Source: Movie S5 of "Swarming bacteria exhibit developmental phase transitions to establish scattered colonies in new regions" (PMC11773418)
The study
The authors grow Capnocytophaga ochracea, a human oral bacterium that glides using the Type 9 secretion system, on agar under anaerobic conditions. They film the swarms for days, measure local motion by particle image velocimetry (PIV), and compare it with simulations.

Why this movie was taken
It is the PIV version of the second of three example timelapses on 1% agar. Wild-type cells (ATCC 27872) were placed as a 5 µl spot on Trypticase soy-yeast extract-hemin agar and kept at 37°C in a humidified anaerobic box under a stereoscope. Single panel: the greyscale image is the unlabelled swarm on agar; the superimposed orange arrows are computed velocity vectors showing local direction and relative speed, averaged over small groups of cells and smoothed over 10 frames. Images were taken every 5 min; the printed clock runs from 24 to 54 h after inoculation. No scale bar is shown in the frames provided.

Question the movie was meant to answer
Where, in what direction and how fast does the swarm move, and how does this change over time?

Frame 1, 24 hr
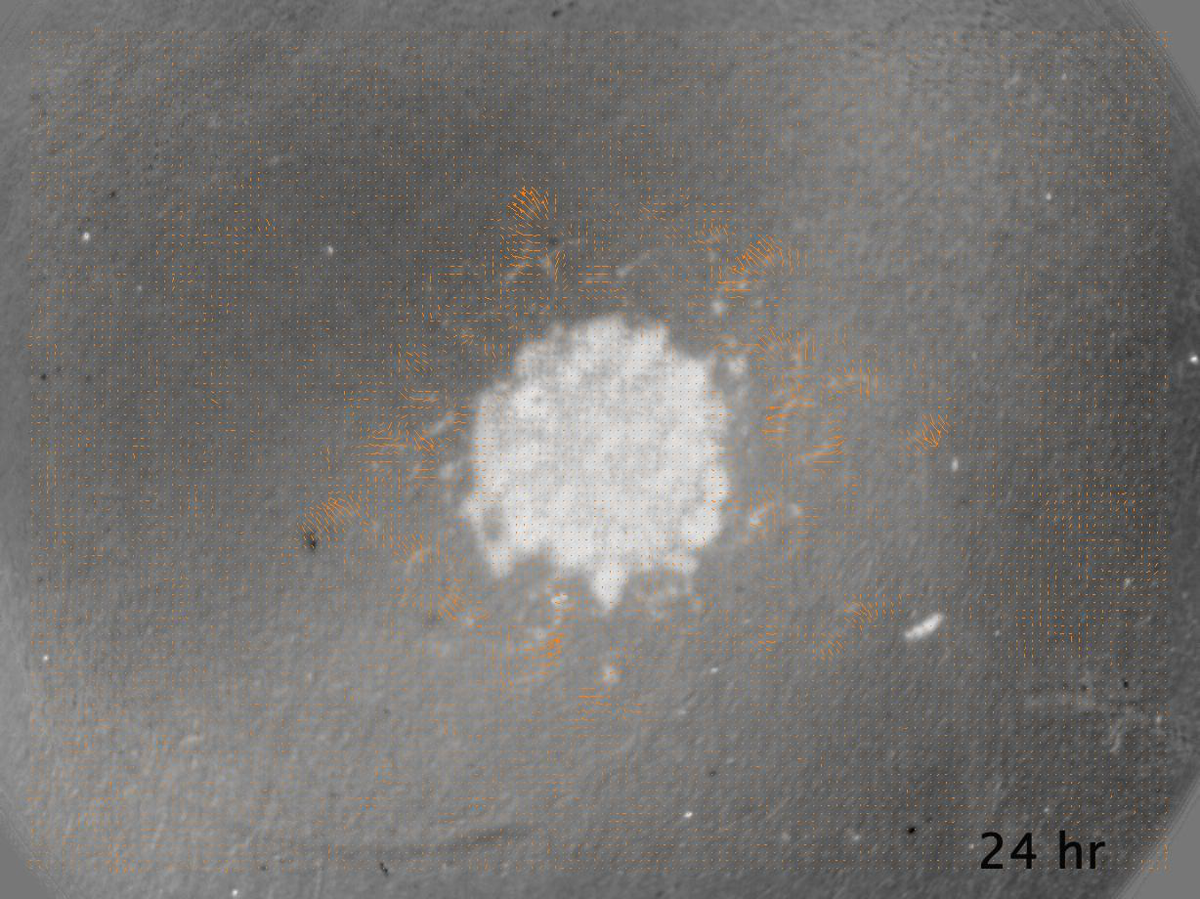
The system is a colony of Capnocytophaga ochracea, a rod-shaped oral anaerobe that has no flagella and moves by gliding. In related gliding Bacteroidota, a proton-driven rotary motor in the cell envelope, built into the Type 9 secretion system, moves adhesins such as SprB along the cell surface. Where those adhesins grip the substrate, the cell is pulled forward. A gliding cell therefore needs a surface to hold, and in a crowd its path is also shaped by its neighbours and by the thin fluid film on the agar. The experiment asks how growth and this single-cell motility combine into swarm flow, with PIV reporting the speed and direction of small groups rather than of individual cells.

At 24 h the inoculated spot has grown into a dense, opaque mound with a lobed edge, surrounded by faint, separate clusters that probably represent the first cells to spread outward. The stronger motion lies in this sparse surround, in isolated patches whose vectors point in differing directions, so there is no coordinated advancing front yet. The mound shows almost no net flow; its cells may be packed and stalled, although PIV would also miss motion that averages out. The weak vectors on distant agar are probably tracking noise.

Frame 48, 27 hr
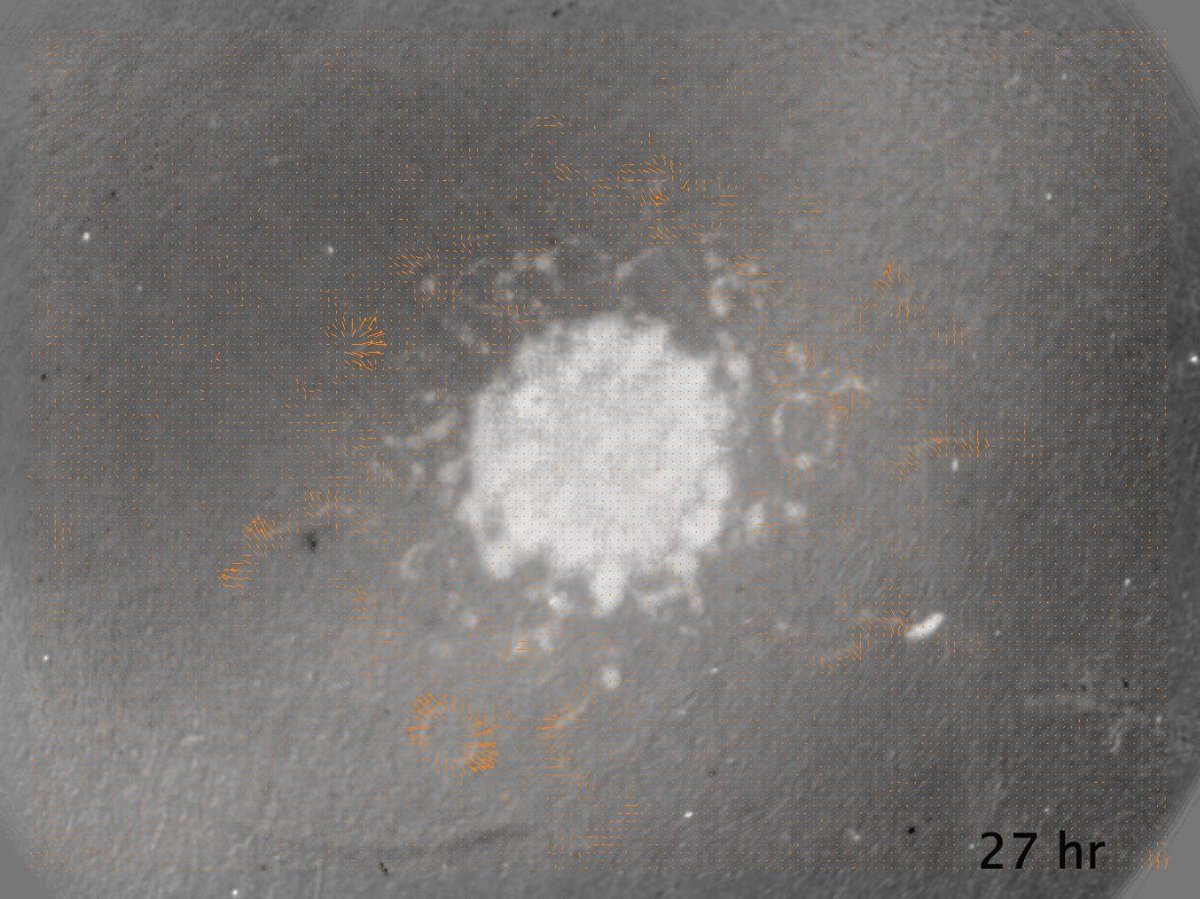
The motile cells are extending the colony as narrow streams and widening loops, while the mound keeps almost the same outline. Toward the left of the mound, one active patch advances past a fixed dark speck by about a third of the mound's width and leaves a faint curved trail. Below the mound, a small active patch opens into a ring that stays centred but widens, gaining nearly half in diameter between 25 and 27 h. Individual groups are therefore moving outward, either as tips or as expanding loops, without a continuous front.

Several places near the mound that were active at 24 h now hold brighter arcs, beads and a ring with weaker vectors. The ring just right of the mound widens a little in the first two hours, then stops as its rim brightens. Cells probably arrive as a thin layer, then multiply and pile up until net flow slows. The loops could begin when gliding cells align and turn; in *Flavobacterium johnsoniae*, dense cells follow counterclockwise paths and form vortices (PMC9127263). However, the vectors around the lower ring point outward across its rim, matching its widening, so they report rim expansion and do not demonstrate circulation.

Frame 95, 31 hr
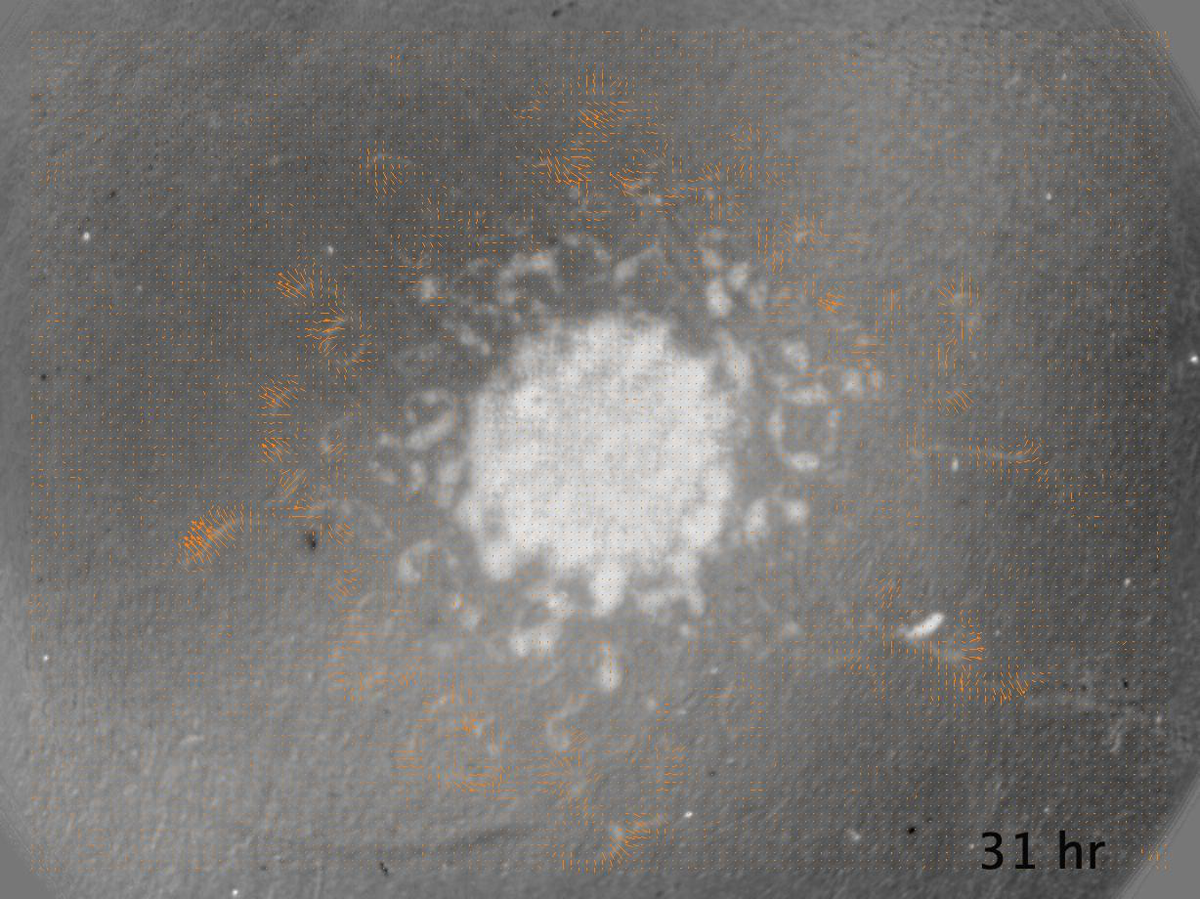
The swarm's motile edge is moving away from the mound as many separate tips, which now form a broken ring around most of it, and the area in coherent motion has grown by about a third since 27 h. The stream left of the mound creeps further past the dark speck. On the opposite side, one stream passes the bright fixed particle and another extends outward, leaving a thin trail of cells. The tips I can follow gain roughly a fifth to a third of the mound's width in four hours. If the spot is a few millimetres wide, that is far slower than the roughly 2 µm/s reached by single gliding *F. johnsoniae* cells (PMC8481357), so turning, reversals, growth or fluid supply probably limits group advance.

The isolated upper-left patch opens into a small ring, and a new active patch appears beyond it, so loops need not end outward spread. Nearer the mound, arcs and loops brighten and stay quiet, supporting arrival followed by thickening. The lower ring behaves differently: it keeps widening until nearly 31 h, with outward vectors strongest on its far side, and then its rim breaks up and the vectors scatter, without a bright rim having formed first. Thinning of the stretched band may have ended its coherent motion, so thickening alone does not explain every loss of flow.

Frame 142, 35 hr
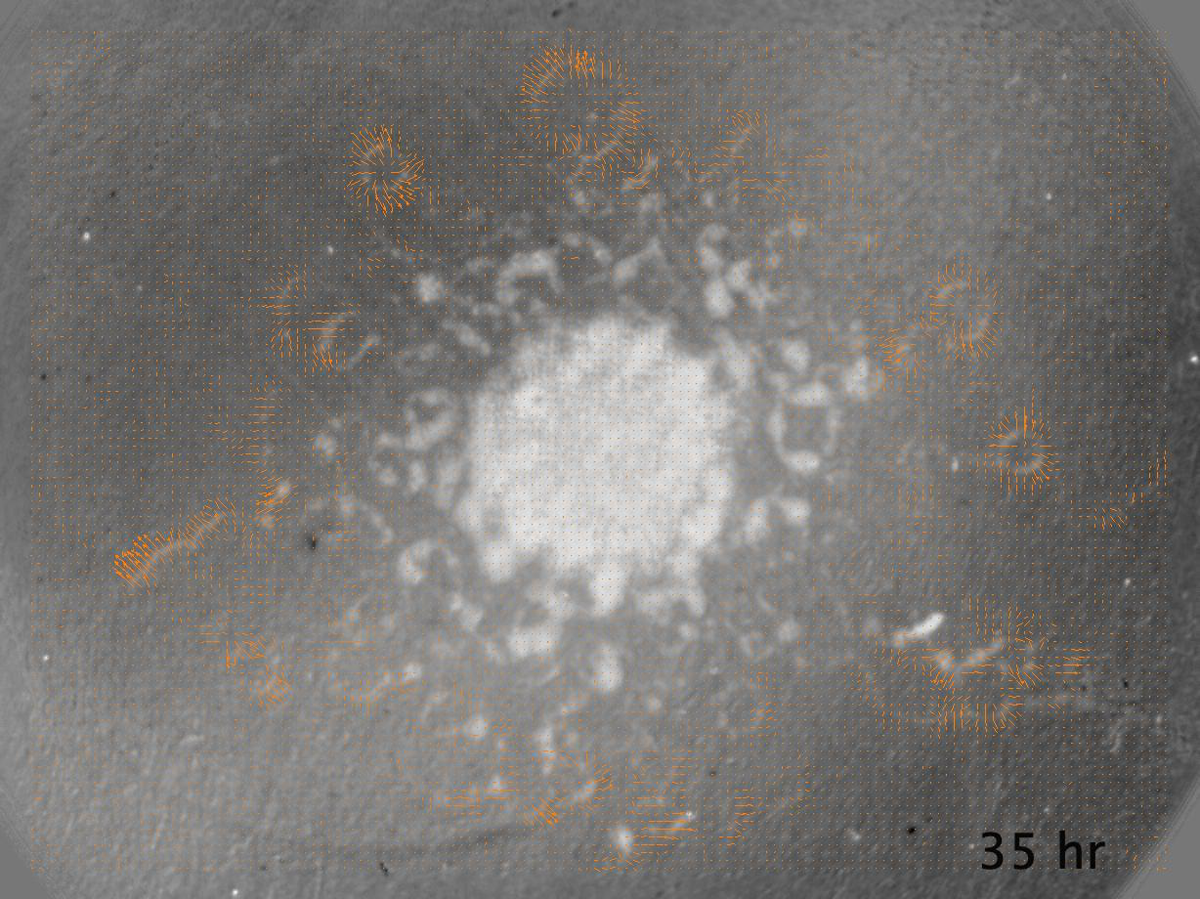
Several of the swarm's leading groups are switching from travelling as streams to opening into rings, and the area in coherent motion rises by about half to its highest level so far. At the far upper left, a compact patch opens into a hollow ring. Above the mound, scattered patches become a larger, incomplete one. Right of the mound, one stream divides: its dense tip stops and opens into a ring with outward, spoke-like vectors, while a much fainter chain of motion continues past it and reaches the limit of the analysed field by about 34 to 35 h. The left stream keeps creeping outward, by about a quarter of the mound's width.

The vectors point outward across the rims, and the upper-left ring has grown, so PIV is mainly reporting outward expansion of the rim. Cells could still circle within the band: at 5-min sampling, fast gliding would not be tracked, whereas slow displacement of the band would. The left stream fits this, with vectors across its trailing length, toward its outer side, as the whole band shifts sideways.

Between the upper-left ring and the left stream, two active patches merge into an arc that later weakens while a bead brightens at its lower end, again linking accumulation to slowing. The mound remains quiet.

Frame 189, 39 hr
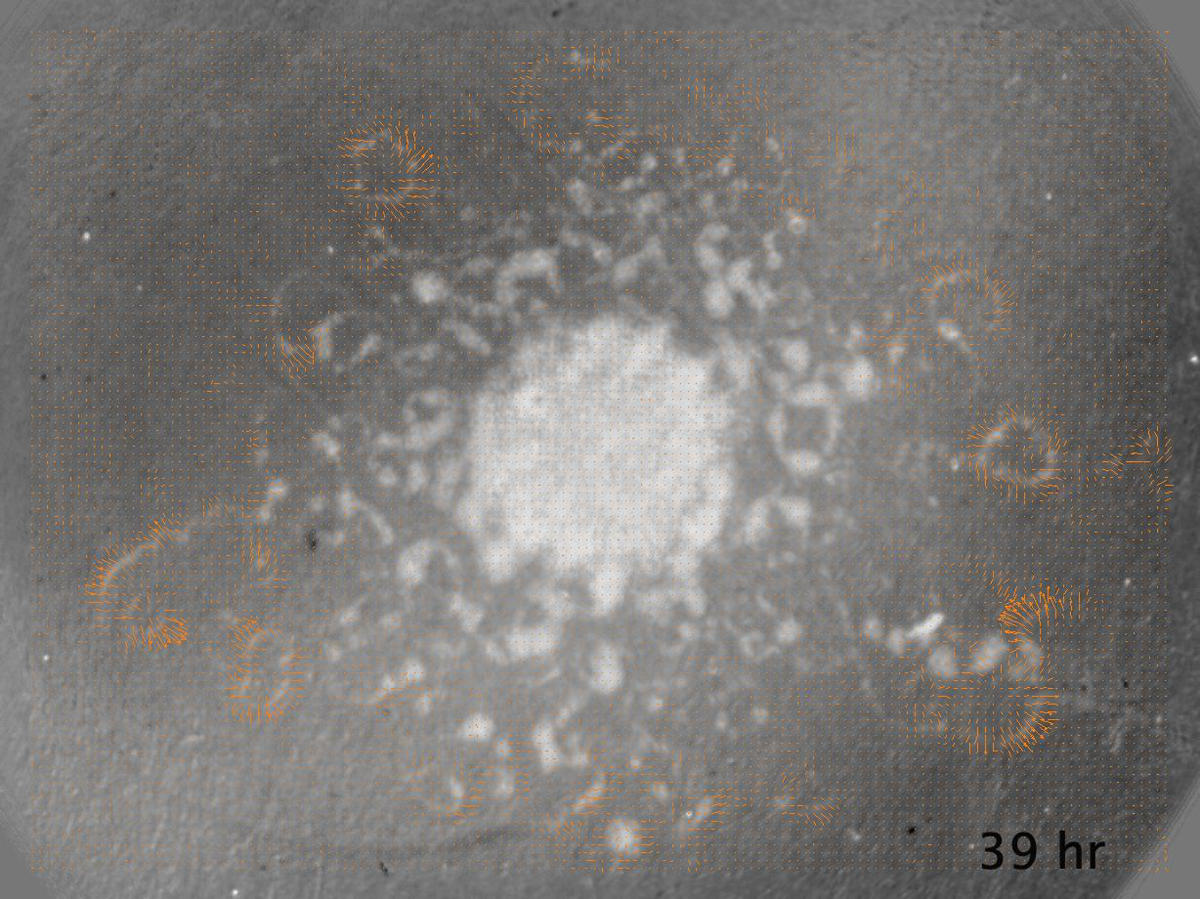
The swarm's edge is now spreading mostly by widening loops rather than lengthening streams. The ring right of the mound grows by about half in diameter while its rim stays continuous and brightens, and its vectors point outward across the rim; the far upper-left ring widens by a similar factor. This strengthens the case for rim expansion; growth probably adds cells as the rim stretches. The left stream gains little outward ground and bows into an open arch, with its leading end curving back. Inside that curled end, a small group becomes one of the most active in the field, its vectors pointing away from the rim and back toward a neighbouring patch that is organising into a ring.

Near the bright fixed particle, one group separates into two behaviours. The stream condenses into quiet, bright beads, while thin arcs on either side sweep away from them with equally strong vectors. Cells probably gather and multiply in the beads while less crowded cells keep moving.

The large ring above the mound widens further, then loses most of its motion and leaves only small beads. Its cells may have spread too thinly to move or be tracked together, so accumulation is not the only route to quiet. The total area in motion has slipped below its level at 35 h.

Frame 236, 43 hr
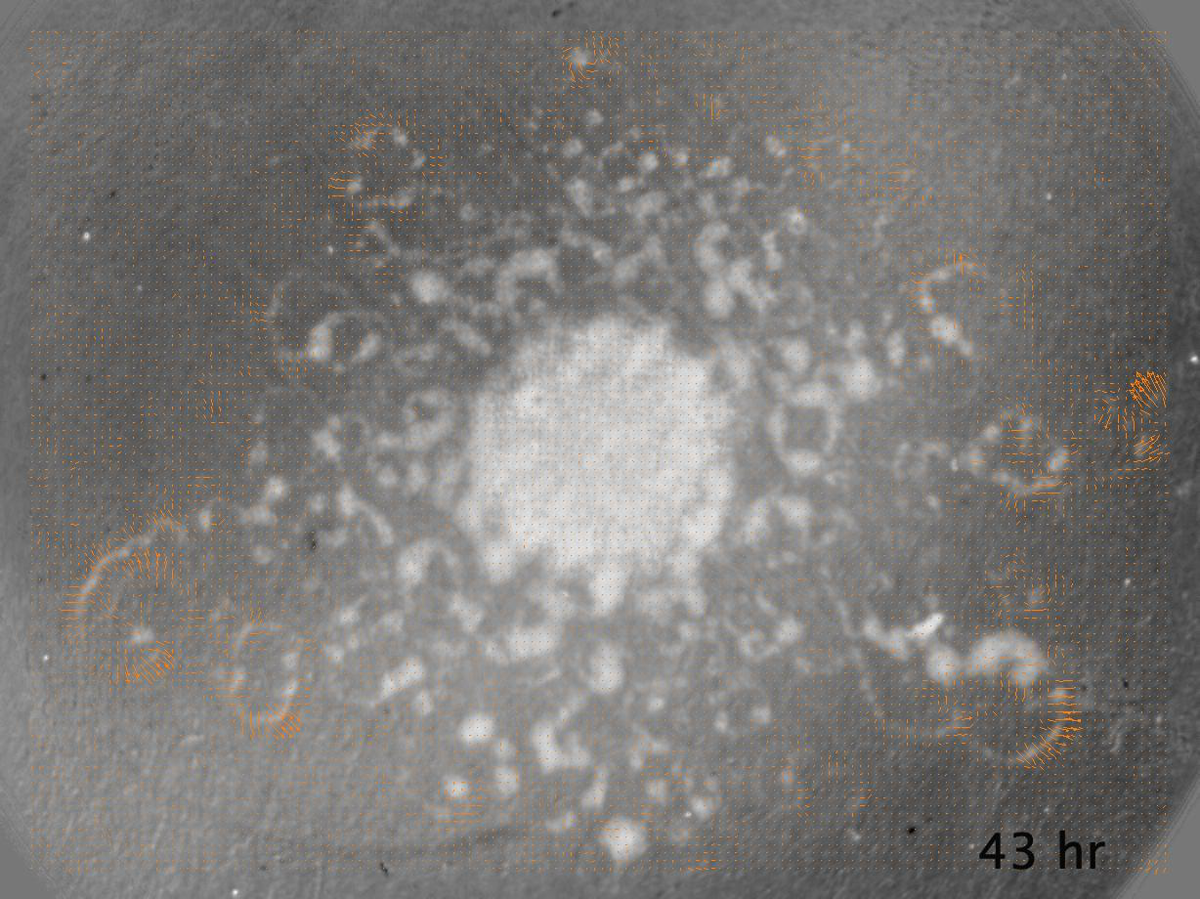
Several rings are now breaking up into clumps instead of widening, and the area in coherent motion falls by about a third. The ring right of the mound enlarges only slightly before its continuous rim breaks into bright beads separated by thinner stretches, and its vectors weaken. The far upper-left ring does the same. Beads that brighten while gaps open suggest that cells are being drawn along the rim into clumps, not just multiplying in place. Cell adhesion, crowding that slows gliding, or capillary forces in the surface film could drive this.

Near the bright fixed particle, neighbouring beads join into a thick, quiet arch. The fast arc above it dies away within about two hours, leaving only a faint patch, whereas the arc below keeps moving outward and sharpens into a bright front. The left group now makes the same split: by about 41 h a bead condenses at the curled end and stays, while thin, strongly moving arcs leave it on either side, inside the outer rim. That rim also creeps outward, and its end nearest the mound begins to bead.

Beyond the beading right-hand ring, where sparse cells had already arrived, a bead forms and a strongly active patch flares up from about 42 h. Its vectors point sideways and back toward the colony, so these cells are spreading locally and not simply extending the edge.

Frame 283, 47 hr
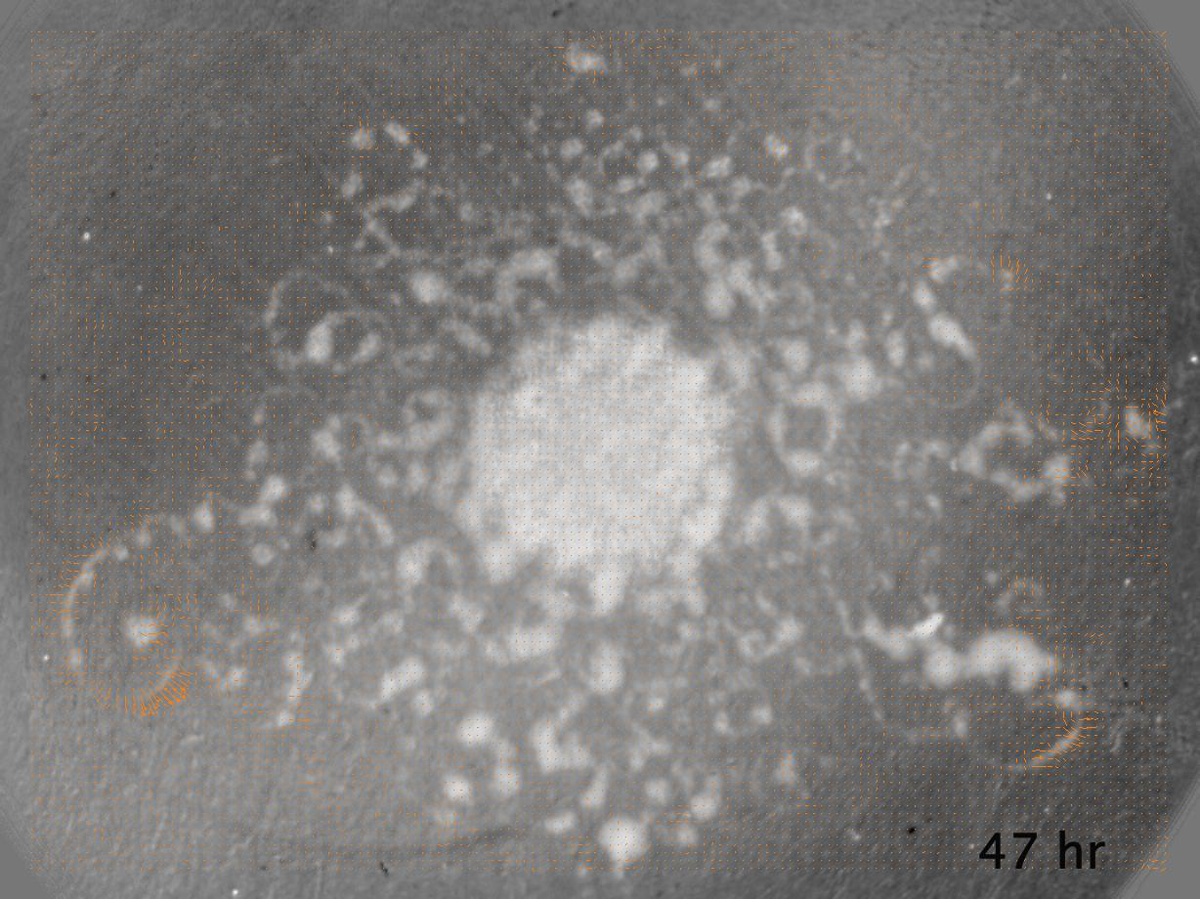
The swarm is losing motion steeply: the area in coherent motion more than halves as stationary beads outlast the arcs that leave them. At the left arch, the bead that condensed earlier grows and brightens without moving, while the thin arc below it keeps sweeping away with strong vectors, so the arch and arc now nearly enclose the bead. As near the bright fixed particle, crowded cells settle while sparser neighbours keep gliding. The arch's trailing part, nearest the mound, breaks into a row of beads, but its outer rim stays continuous and still creeps outward, more slowly than before.

The ring beside it loses much of its left rim and condenses into quiet clumps. Beyond the right-hand ring, the active group fans out around a brightening bead for about two more hours, mostly sideways and back toward the colony, and then dims as the bead consolidates: another stationary bead with a short-lived moving fringe. The lower-right front slows and shortens as the bead at its upper end grows. Clumping therefore overtakes even young groups, although falling nutrients or a drying surface could also contribute.

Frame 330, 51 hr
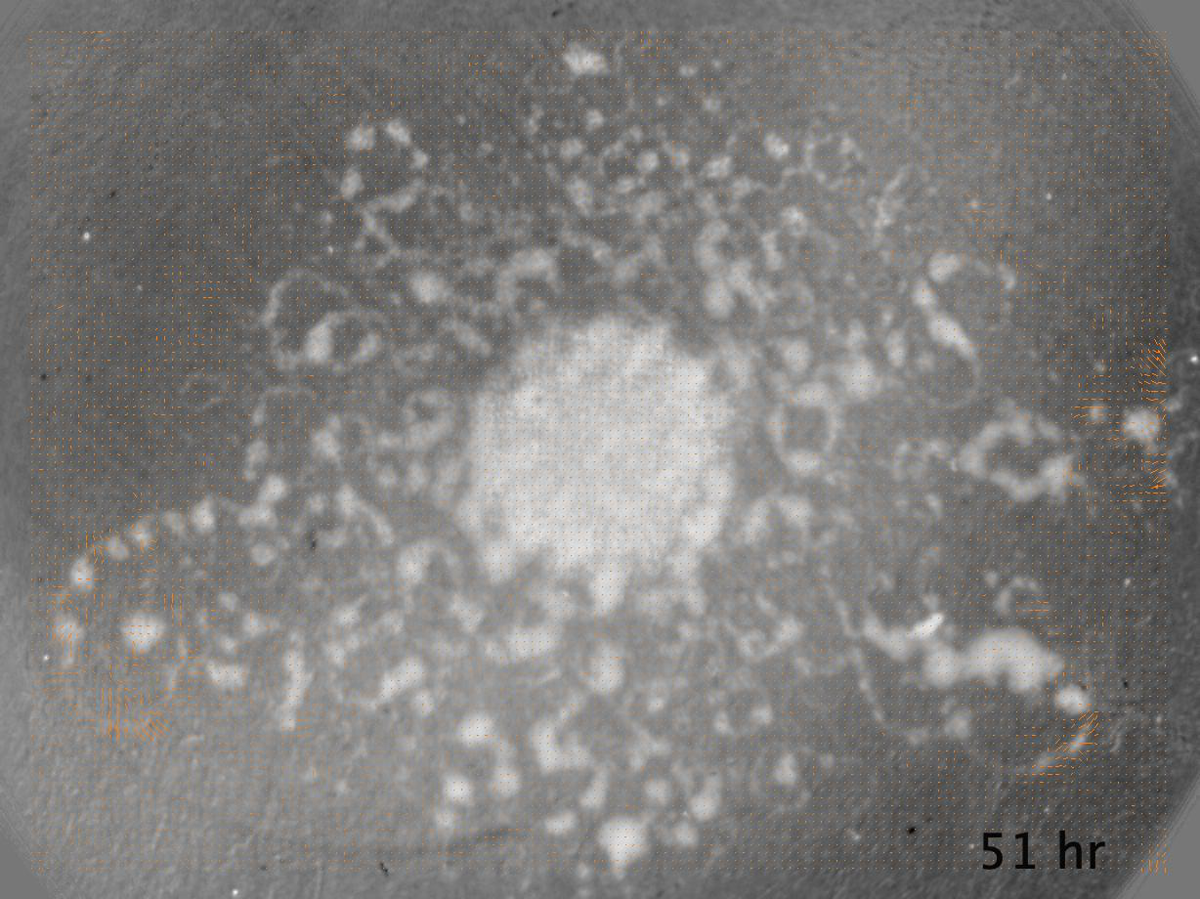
The swarm's last broad moving rim is now settling into clumps. The left arch's outer part, still continuous at 47 h, gathers into beads that extend the row already formed nearer the mound, and the rim nearly stops advancing. The bead centres lie about an eighth of the mound's width apart near the mound and about a fifth apart toward the outer tip. Similar but not constant spacing suggests that the band became unstable along its length, with cells drawn from the thinning gaps into nearby clumps. Density-dependent slowing or capillary forces could do this; PIV cannot tell them apart. The bead inside the arch grows. The thin arc that left it breaks up too: its end nearest the mound condenses into small, quiet clumps, while the rest fades into a diffuse patch with weaker vectors, probably because its cells have thinned out.

Beyond the right-hand ring, the bright bead stays put and fills out while strong vectors gather along the outer limit of the analysed field, where a faint arc lies. These vectors point back toward the colony or along the limit, so they do not show cells leaving; a thin group may be moving in from beyond it. A small bead also forms behind the bright one. The lower-right front fades and creeps only slightly while its upper bead enlarges. A faint small ring becomes clear on open agar to the left, so sparse outlying cells are still organising.

